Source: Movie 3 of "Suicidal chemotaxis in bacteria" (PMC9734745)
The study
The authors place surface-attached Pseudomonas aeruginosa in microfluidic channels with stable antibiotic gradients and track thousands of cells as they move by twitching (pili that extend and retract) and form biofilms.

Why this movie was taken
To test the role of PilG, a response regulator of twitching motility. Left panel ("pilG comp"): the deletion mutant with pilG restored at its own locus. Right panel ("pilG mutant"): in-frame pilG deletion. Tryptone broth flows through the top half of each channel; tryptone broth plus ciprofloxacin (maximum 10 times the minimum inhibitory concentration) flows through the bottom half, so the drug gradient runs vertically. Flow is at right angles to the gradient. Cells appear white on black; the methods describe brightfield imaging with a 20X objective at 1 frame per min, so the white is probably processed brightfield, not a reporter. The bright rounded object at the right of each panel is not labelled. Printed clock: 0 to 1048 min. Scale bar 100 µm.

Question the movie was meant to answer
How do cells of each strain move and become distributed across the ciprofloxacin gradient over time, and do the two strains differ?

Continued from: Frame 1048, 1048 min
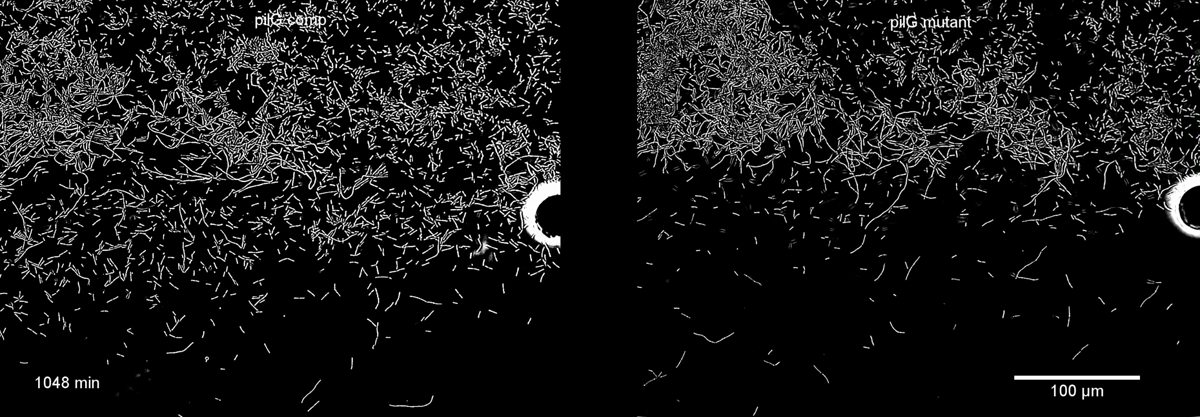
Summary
Attached *P. aeruginosa* divide where ciprofloxacin is low and, where it is higher, keep growing without dividing, probably because DNA damage triggers the SOS division block. Both strains began as scattered short rods (0 min), and almost half the complemented cells were lost in the first 22 min, against about a fifth of mutants. From about 176 min, cells in the middle and on the drug side elongated in both strains, so filamentation does not need PilG. By 396 min, complemented daughters had spread into a loose drug-free band, while mutant daughters stayed in tight clusters, as expected if weakened pilus-driven movement leaves siblings together. The drug side thinned in both strains, through detachment, lysis or departure. Complemented movement showed no preference for the drug until a first hint near the growth edge after about 528 min; from about 718 min rods appeared in rising numbers beyond that edge. By 960–1048 min they filled a zone reaching about 100 to 120 µm past it, mostly as short rods, with steep thinning deeper in. Mutant clusters merged behind a filament mesh that advanced little, with short rods building up just beyond it late on. Many of the deepest filaments in both strains stayed fixed.

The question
The movie largely answers this. From similar scattered starts (0 min), both strains become dense on the drug-free side, but only complemented cells heavily populate the adjoining drug-exposed zone (776, 960 and 1048 min). Near the end the mutant has about half the complemented number of short rods in the first 60 µm beyond its margin and under a third in the next 60 µm. Movement differs too. Early on, about half of complemented cells but a quarter of mutants shift more than 4 µm in 20 min, so losing PilG weakens twitching without abolishing it. From about 856 min, tracked complemented movers in the drug-exposed zone go toward ciprofloxacin two to three times as often as away, drifting 1 to 2 µm toward it in 20 min; mutant movers there are few and show no clear preference. Flow runs across the gradient, and random dispersal alone would not give each cell a net drift, so biased twitching is the likeliest explanation. PilG is also needed for twitching chemotaxis toward succinate (PMC11371657). Because the mutant also moves less, weak motility and lost steering cannot be fully separated, and one channel per strain gives no replication.

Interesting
First, the bias and the filling of the drug zone come late, after the band has become crowded. Crowding, a secreted signal or simply more potential emigrants could explain this. I am confident of the timing but unsure of the cause; varying seeding density and tracking the escape rate per cell would test it.

Second, the steep outer limit of short complemented rods moves some 45 µm deeper between 856 and 1032 min, then nearly pauses. Arrivals may stall, die, detach or reverse at a threshold concentration, while growing numbers push that threshold back, perhaps because the band changes local drug exposure. The boundary is clear, its mechanism unknown. Changing the maximum drug concentration, with a tracer dye to map the gradient, would show whether it follows concentration; tracking with a viability dye would separate the fates.

Third, many of the deepest filaments stay attached and lengthen little over hours, in both strains, although a few still grow slowly. They could be dead or alive but growth-arrested. I am fairly sure most stall, but not of their viability. Staining with propidium iodide, then washing in drug-free broth to look for regrowth, would distinguish these.

